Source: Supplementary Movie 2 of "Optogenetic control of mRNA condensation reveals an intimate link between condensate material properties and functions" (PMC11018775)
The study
The authors build a light-responsive protein, optoMCP-FUS, to control condensate formation in living cells, and test how condensates and their material properties affect the mRNAs they are designed to recruit. The protein joins stdMCP (binds MS2 stem-loops), Cry2PHR (blue-light sensor), mCherry and the N-terminal disordered region of FUS.

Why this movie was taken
It is part of the basic description of the tool, and covers the deactivation phase, after blue light is withdrawn from a cell that had been activated. The cell is a live immortalised mouse embryonic fibroblast whose endogenous β-actin gene carries MS2 binding sites. Single panel, confocal; red should be mCherry, i.e. optoMCP-FUS. The mRNA itself is not separately labelled. The printed clock runs from 0 to 68 sec over 35 frames (2 s per frame), but the supplementary description says one image every 20 s, so the true time scale is unsure. No scale bar is visible in the frames seen.

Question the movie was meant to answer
How does the distribution of optoMCP-FUS in the cell behave over time once blue light is withdrawn?

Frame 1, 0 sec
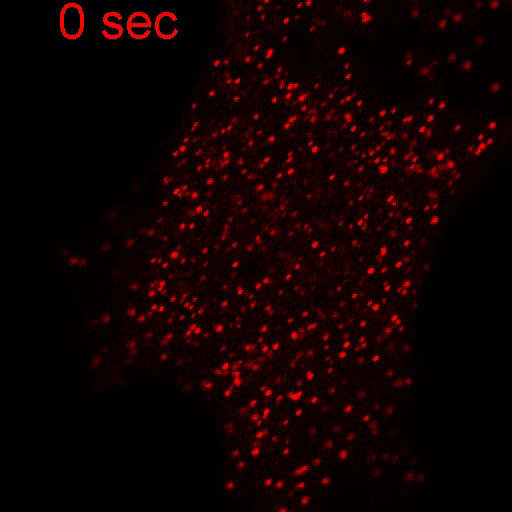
This fibroblast is in the activated state, with much of its optoMCP-FUS gathered into hundreds of separate condensates and only a faint mCherry haze left between them. Each part of the protein has a job. Cry2PHR absorbs blue light through its flavin and self-associates, the disordered FUS region adds many weak contacts that favour condensation, and stdMCP grips the MS2 stem-loops in β-actin mRNA. Light therefore raises the protein's valency until it separates from the surrounding cytoplasm, and bound transcripts could be drawn in. Because the mRNA is unlabelled, this movie reports only the protein.

The condensates are small and spread through the cell body and into its extensions, as expected if they nucleated at many sites rather than coarsening into a few large drops. Some sit as doublets or elongated bodies, which may be touching or incompletely fused, though one frame cannot show which. No clear nuclear outline stands out.

The experiment now asks whether this assembly needs continued light. In other work, Cry2 returns to its dark state over minutes, so loss of oligomers should let the condensates dissolve and refill the diffuse pool. If FUS contacts had hardened, condensates would persist instead. The uncertain clock limits any rate estimate.

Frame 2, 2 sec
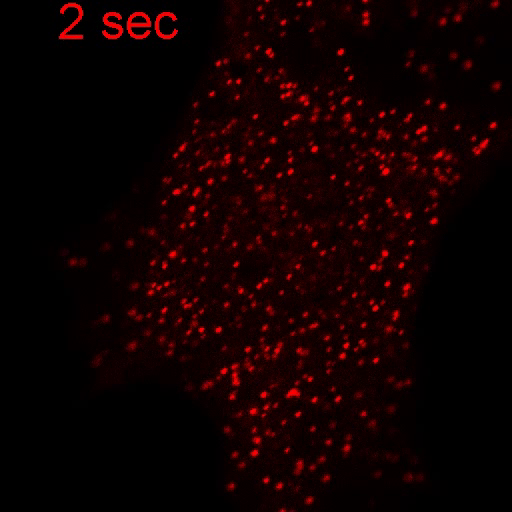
The fibroblast remains in its condensed state. About a tenth fewer condensates are distinct and the mCherry held in them is about 5% lower, but the count wavers by this much in the same cell under light (companion activation movie), and the haze has not risen. One step therefore cannot show whether dissolution has begun. Little loss is expected this early, because Cry2 studied elsewhere keeps signalling for minutes after light stops.

The condensates do move. Those around the centre of the cell barely shift, while many elsewhere move in differing directions by a good part of their own width. In the activation movie, recorded every 2 s, condensates need 16 to 20 s to move as far, which supports 20 s between these frames. Thermal jostling and cytoskeletal stirring probably drive this, with local tethering in the centre.

The large irregular body in the lower cell changes outline, from dipped to domed, and an elongated one nearby tilts. Touching condensates rearranging, rotation or liquid-like relaxation could each do this; fusion is not established.

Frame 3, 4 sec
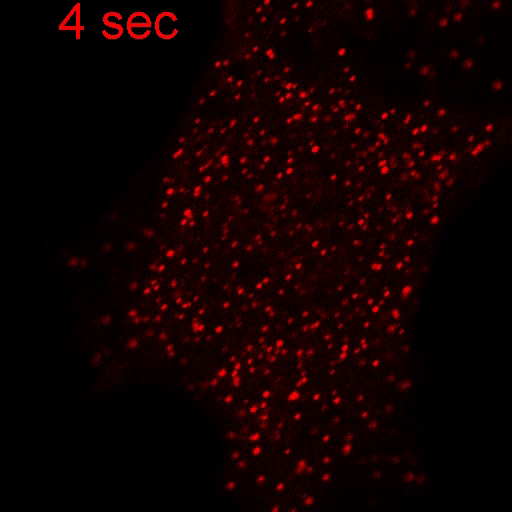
The fibroblast still keeps most of its optoMCP-FUS condensed, but the mCherry held in condensates is now about a tenth below the start, a small fall that the haze does not yet mirror clearly. Loss of Cry2 oligomers may be starting to tell, although two steps are few to judge by.

Condensates also change how they meet. The large irregular body in the lower cell, domed a frame ago, is now a compact, tilted oval. At the top of the field, in a dim area that may belong to a neighbouring cell, a vertical stack of spots gives way to one larger, brighter body. Both fit liquid-like coalescence, in which surface tension rounds joined drops, but rotation, overlap or movement through the focal plane could look the same. By contrast, the stacked group near the lower-left edge and the elongated row in the right-hand extension stay unmerged, so contact does not always lead to quick fusion. Cytoskeleton may hold these neighbours side by side, or they may be slow to fuse; the protein signal alone cannot say which.

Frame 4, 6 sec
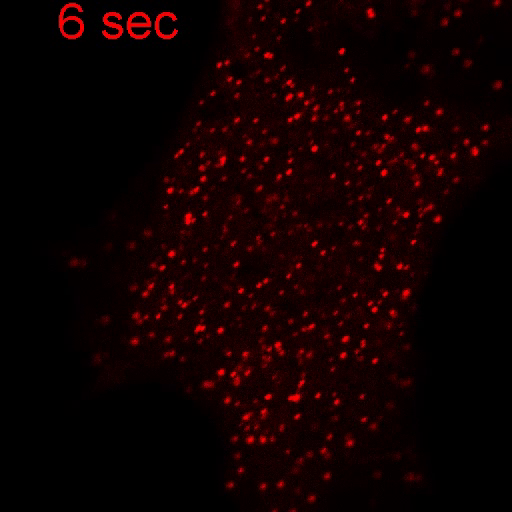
The fibroblast is beginning to lose condensed optoMCP-FUS: condensates are fewer, and the mCherry held in them is down by nearly a fifth from the start. The haze has begun a slight rise across both centre and periphery, as expected if falling Cry2 valency lets molecules escape into the surrounding fluid. Most of the protein nevertheless remains condensed.

Neighbouring condensates keep rearranging, with mixed outcomes. In the right-hand extension, the elongated row I described as unmerged has become a compact, rounder body, and a cluster near the left side of the cell body has also drawn together, as liquid-like fusion would produce. But the stack near the lower-left edge has loosened into a shorter group with separate neighbours, suggesting that its members were touching or overlapping without joining. The large body in the lower cell, compact a frame ago, has a side lobe again, so a rotating cluster or a newly arrived neighbour fits better than a drop rounding up. Cytoplasmic stirring probably drives these encounters, while changes in focus could mimic some of them.

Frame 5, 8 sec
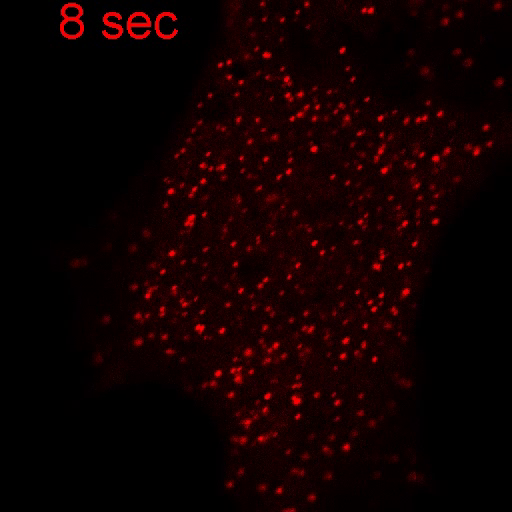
The fibroblast is dissolving its condensates gradually. About a quarter of the condensed mCherry present at the start has gone, bright condensates are fewer as well as faint ones, and the haze between them is higher in both centre and periphery. Focus drift would not raise the haze as spots dim, so release of optoMCP-FUS as Cry2 oligomers come apart fits best. Some faint condensates in the mid-cell and toward the right edge are less distinct; small ones have the least material to lose.

The bright body at the top of the field is now two separate spots. If it is the one I read as possible coalescence at clock 4, that reading is weakened: overlap or rotation of unfused neighbours fits better, since a fused liquid drop would not readily split.

Mobility differs by region. Several mid-cell condensates, including close pairs, hold nearly the same positions, while the group at the base of the right-hand extension rearranges from a loose cluster into a chain. Local differences in crowding, chromatin or cytoskeletal motion probably explain this, though none is labelled.

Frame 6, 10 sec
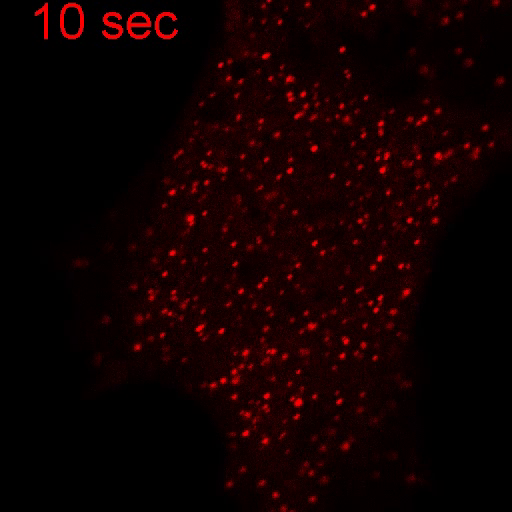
The fibroblast keeps losing condensed optoMCP-FUS, with about a third of the starting amount gone, and the haze keeps rising to match. Remaining Cry2 and FUS contacts still hold the rest together.

Mobility differs clearly by region. Condensates across a broad central area shift only about half as far per frame as those in the lower cell and toward the right-hand extension, which move and regroup. The still ones may lie in or against the nucleus, where chromatin would confine them, but no nuclear marker tests this; dense cytoskeleton could do the same.

Contacts again end both ways. A lower-mid-cell pair is now one brighter body, and the elongated condensate at the left of the cell body is rounder, both compatible with fusion. But a streak near the lower-left edge has separated into distinct spots, and the pair at the top of the field has swung to a tilt without joining, supporting unfused neighbours there. The large lower body looks compact beside a small separate neighbour, which favours a passing neighbour over a lobe of the same drop.

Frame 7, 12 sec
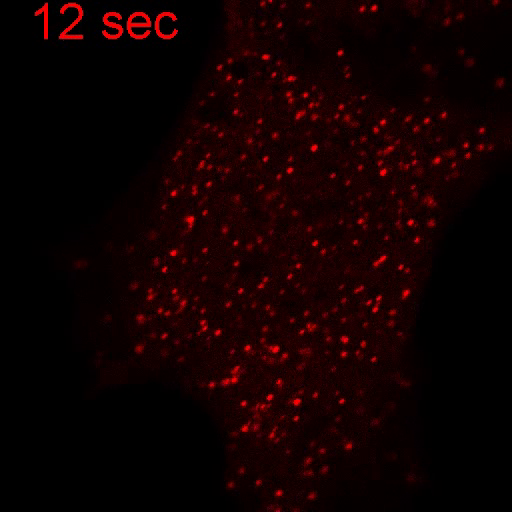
The fibroblast has now released about two fifths of its condensed optoMCP-FUS. Condensates are fewer, the survivors are dimmer on average, and the haze is about a quarter above its starting level. Condensed and diffuse protein therefore trade off steadily as Cry2 reverts, with no sign of a single sudden threshold for the whole cell.

Condensates keep meeting and parting. On the right side of the cell body, a separated pair has drawn into a short rod. A liquid bridge could have formed, but the rod has not rounded, so close contact fits equally well. Near the lower-left edge, separate condensates bunch into a bent chain, perhaps gathered by cytoskeletal motion. Conversely, the pair at the top of the field swings level and moves farther apart, favouring neighbours that never fused. A bright lower-mid-cell body becomes a dimmer, irregular cluster; if this is the one I read as possibly fused at clock 10, overlap now fits better.

The large lower body stays compact as its small neighbour disappears from view, through departure, defocus or merging. Central condensates again barely move, supporting lasting local confinement there.

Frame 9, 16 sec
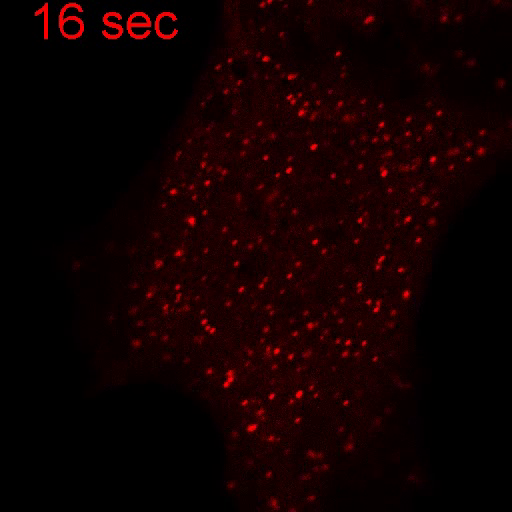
The fibroblast passes the halfway point of dissolution here: less than half of the starting condensed mCherry remains, while the haze is about a third brighter than at the start. Because the diffuse pool rises as condensates dim and the cell's total signal stays level, protein release explains the loss better than bleaching or defocus. Fewer distinct condensates remain in the lower cell and near the left edge, and several there are fainter.

The bent chain near the lower-left edge shortens into a thick, curved body, and a body below it becomes a brighter oval as nearby spots disappear, both compatible with fusion. Neither has rounded fully, so tight packing remains possible. The pair at the top of the field also draws into one elongated body, so my case that it never fused applies only up to clock 12.

The rod on the right side of the cell body resolves into two spots, favouring unfused contact there, and three condensates left of the lower mid-cell line up as distinct beads. Central singles and pairs still barely move, consistent with continued confinement.

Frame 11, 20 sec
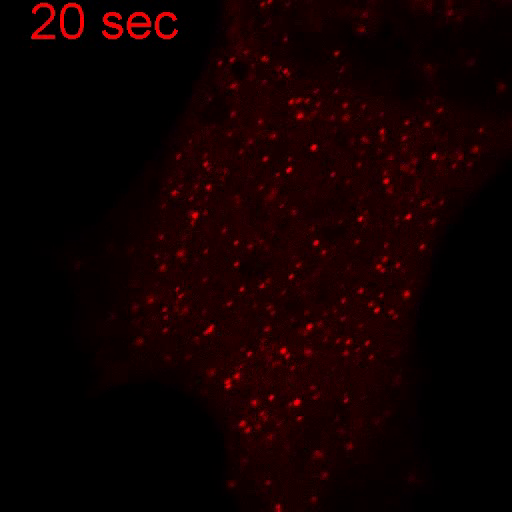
The fibroblast continues to dissolve its optoMCP-FUS: only about a third of the starting condensed mCherry is left. Bright condensates are affected too, with roughly a third of those present at clock 16 falling out of the bright class, while faint ones grow sparser toward the right-hand extension and in the lower cell. Loss from condensates of all brightness is what falling Cry2 valency would produce; the haze rises a little further as they shrink.

Two contacts I called compatible with fusion at clock 16 now come apart. The thick body near the lower-left edge first straightens into a beaded chain, then splits into a close pair and a separate neighbour, and the bright oval below it resolves into two spots. Both were more likely packed, unfused condensates. The three beads left of the lower mid-cell instead draw into a compact doublet and then a tilted rod, which could be early fusion or overlap. Central condensates still hold their places, so this regrouping remains regional.

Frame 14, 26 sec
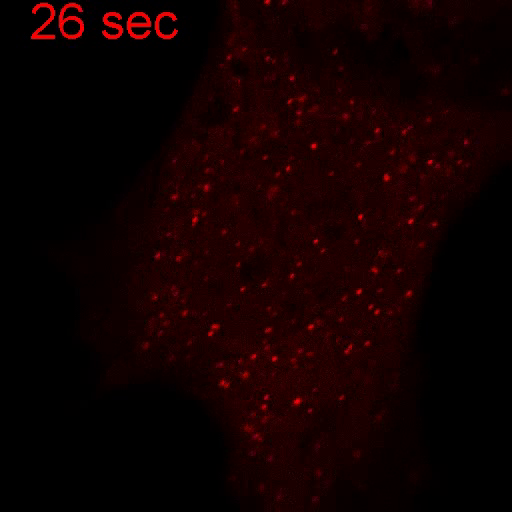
The fibroblast has released most of the optoMCP-FUS from its condensates: about a fifth of the starting condensed mCherry remains, fewer condensates are distinct across the cell, and many survivors are dimmer. The most useful evidence is central. Several condensates there fade while keeping their places, so sideways movement cannot explain their loss; falling Cry2 oligomerisation would shrink them by releasing protein. The haze creeps up again and the cell's total mCherry signal holds level, which argues against bleaching as the main cause.

Contacts still rarely end in one round body. The rod left of the lower mid-cell bends and then resolves into separate spots, so packing or overlap now fits better than the early fusion I allowed. The close pair near the lower-left edge swings from upright to side by side, then tilts, without merging, perhaps because its members adhere or share a tether. The large lower body remains among the brightest, as expected if larger condensates outlast small ones.

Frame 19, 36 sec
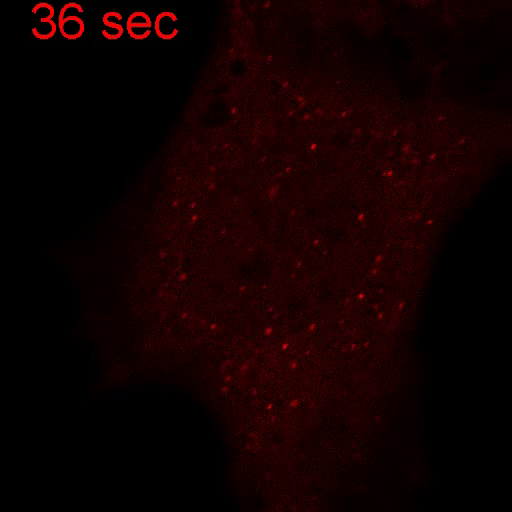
The fibroblast nears the end of its main dissolution. The number of distinct condensates halves from clock 26, less than a tenth of the starting condensed mCherry remains, and most of those in the lower extension are gone. Many fade without neighbours brightening to match, so fusion into larger drops cannot account for the loss. The haze gains only slightly, because little condensed protein is left to release, and rounded gaps near the upper-left edge, probably organelles that exclude the protein, stand out more sharply against it. The total mCherry signal stays level, favouring release over bleaching.

As Cry2 oligomers come apart, the remaining FUS contacts seem too weak to hold most condensates together, arguing against widespread hardening. Survival is uneven: a few central condensates stay bright in place, perhaps because they started larger. The large lower body also dims, most abruptly at the end, so size delays loss at best, unless focus shifted. The close pair near the lower-left edge separates and one member fades, so any adhesion or tether was temporary.

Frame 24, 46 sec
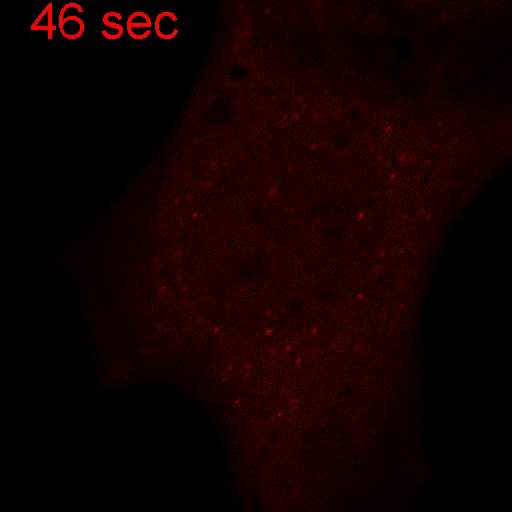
The fibroblast dissolves nearly all that was left of its optoMCP-FUS condensates. The number falls by more than half again and nearly all survivors dim, step by step rather than in one collapse. In the central region, one bright condensate fades markedly without moving and another nearby disappears in place, as expected when protein leaves them. A neighbour there stays compact and fairly bright.

As the spots clear, a smoother, rounded central area emerges with blurred dark patches inside, probably the nucleus and its nucleoli. This strengthens my earlier guess that the least mobile condensates lie in or against the nucleus, held by chromatin, though no nuclear marker confirms it. A fuzzy elongated patch there outlasts many sharper spots. The companion activation movie shows a patch in the same nuclear position before blue light was given, so it is probably not a light-made condensate; a transcription site where stdMCP binds nascent β-actin mRNA fits best.

The haze barely rises now because little condensed protein remains to be released, and the level total signal gives no sign of appreciable bleaching.

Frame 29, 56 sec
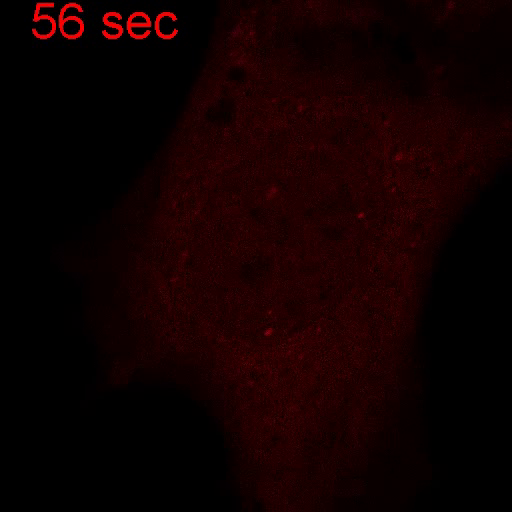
The fibroblast clears almost the last of its cytoplasmic condensates. The lower cytoplasm goes from a scatter of spots to almost none, mostly early in this interval, and several on the left fade in turn. No large drops form in their place and the total mCherry signal stays level, so the protein joins the diffuse pool as Cry2 oligomers fall apart.

The probable nucleus is easier to make out, slightly dimmer than the cytoplasm around it. Spots that hold their places there now separate into two kinds. Two near its lower and lower-right edge fade almost completely by the end, so confinement alone does not preserve a condensate. Others last: the fuzzy patch, a compact spot on the right that dims somewhat, and a brighter one near the lower edge with a small faint companion. The companion activation movie shows this lasting set in the same arrangement before blue light, whereas the two fading spots are absent there. The lasting spots therefore fit stdMCP held at β-actin transcription sites, although no RNA label confirms it. The few remaining cytoplasmic spots right of the nucleus still shift and dim.

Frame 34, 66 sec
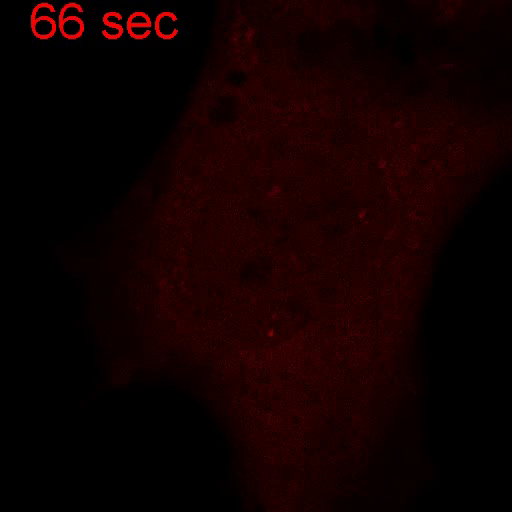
The fibroblast has nearly finished dispersing its optoMCP-FUS, and the change is now slow because few condensates remain. The spot above the probable nucleus fades by the end, while the few to its right keep shifting and become faint. No large drops replace them. The mCherry haze stays level, having returned to about its brightness before activation in the companion movie of this cell, as complete release would predict.

What persists is mainly nuclear. The fuzzy patch, the compact spot on the right and the brighter one just inside the lower nuclear edge all keep their places, with only slight dimming or blurring, and a small faint spot lingers beside the last. All four were there before blue light, so they need no light-driven condensation, and they have dimmed back toward their pre-light contrast. Binding of stdMCP to nascent β-actin mRNA is the likeliest explanation. The number is plausible: mouse embryonic fibroblasts are typically tetraploid, and a tagged Egr1 gene shows up to four transcription sites per nucleus (PMC13197786). An RNA label would still be needed to prove it.

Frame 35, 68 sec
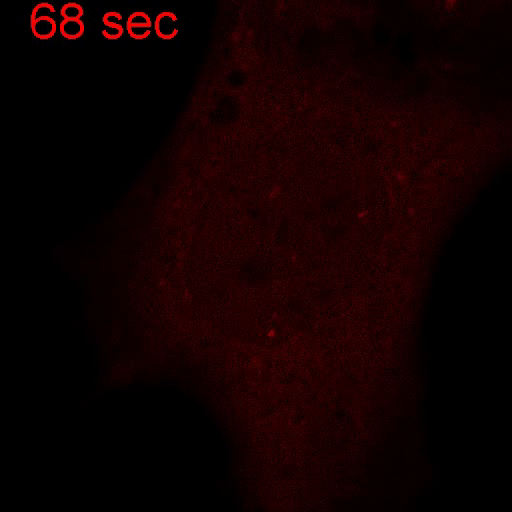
The fibroblast ends with its optoMCP-FUS almost wholly dispersed, and little changes in this last step. A few faint cytoplasmic condensates to the right of the probable nucleus still shift, while the haze stays level. The nuclear spots keep their places: the right-hand one only tilts and the one near the lower edge stays bright. Since they were present before activation, they are more likely β-actin transcription sites than undissolved condensate.

Over the whole movie, condensed mCherry fell smoothly from the first frames while the haze rose to match, without large drops forming. Assembly therefore depends on continued Cry2 activation and is largely reversible, with FUS contacts alone too weak to sustain most condensates. Condensate motion fits 20 s per frame, so half the condensed signal was lost in about 2.5 minutes and nine tenths in about 5.5. In other work, a Cry2-based clustering tool took several minutes to recover in the dark (PMC9763335). A few close pairs in the probable nucleus stayed distinct for at least 100 s, suggesting tethering or slow fusion; faster-moving cytoplasmic pairs cannot be followed reliably at this interval.

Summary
OptoMCP-FUS condenses because blue light makes Cry2PHR self-associate while the FUS region adds weak contacts. Without light, Cry2 reverts and that multivalency is lost. At clock 0 the fibroblast holds roughly 450 to 500 detectable small condensates. Condensed mCherry then falls smoothly: about a quarter is gone by clock 8, half by 14, four fifths by 26 and over nine tenths by 36. By 68 only a few faint cytoplasmic condensates remain, besides persistent nuclear spots. No large drops form, so the condensates dissolve rather than coarsen. The haze rises as they shrink, reaches half its gain by about clock 16 and ends near its level before activation in the companion movie of the same cell, while total signal stays within a few percent. Protein therefore returns to the diffuse pool. Off-centre condensates move as far per frame here as in 16 to 20 s of that movie, which is timed at 2 s per frame. The true interval is thus probably 20 s, giving a half-time near 2.5 minutes and nine tenths lost in about 5.5.

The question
After blue light is withdrawn, optoMCP-FUS goes from hundreds of condensates to a nearly diffuse distribution through cytoplasm and probable nucleus. The movie answers this clearly. Frames 0 to 16 show the first half of the loss, 16 to 36 most of the rest, and 46 to 68 the near-diffuse end state. The matching rise in haze at level total signal favours release over bleaching, provided the file was not intensity-corrected. The rate is estimated rather than certain, because it rests on matching condensate motion to the companion movie. This is one cell with no view of the mRNA, so it cannot show whether transcripts were released too.

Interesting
Three clear spots and a fainter fourth in the probable nucleus hold position to 68. The same set is visible in this cell before blue light, brightens during activation and dims back afterwards, whereas other confined nuclear spots dissolve. They are probably β-actin transcription sites bound by stdMCP, with extra protein gathering there in light; four fits typically tetraploid mouse fibroblasts (PMC13197786). I am fairly confident they are not residual condensate, less so of identity. Test with MS2 or β-actin intron FISH, transcription inhibition, or cells lacking MS2 sites.

Central condensates move about half as far per frame as peripheral ones, best seen from 0 to 16. The area matches the probable nucleus that appears later, so chromatin may confine them while cytoskeletal motion stirs the others. I am confident of the contrast, moderately of the cause. Test with a nuclear dye, particle tracking, and actin or microtubule drugs.

Neighbouring condensates often seem to meet and part without rounding into one drop, as with the rod on the right of the cell body at 12 to 16, and a few confined pairs stay distinct for 100 s or more. They may be viscous, coated or separately tethered, yet still reversible. I am only moderately sure, since overlap in depth can mimic contact and cytoplasmic condensates can swap places between frames 20 s apart. Test with fast volumetric imaging and FRAP.

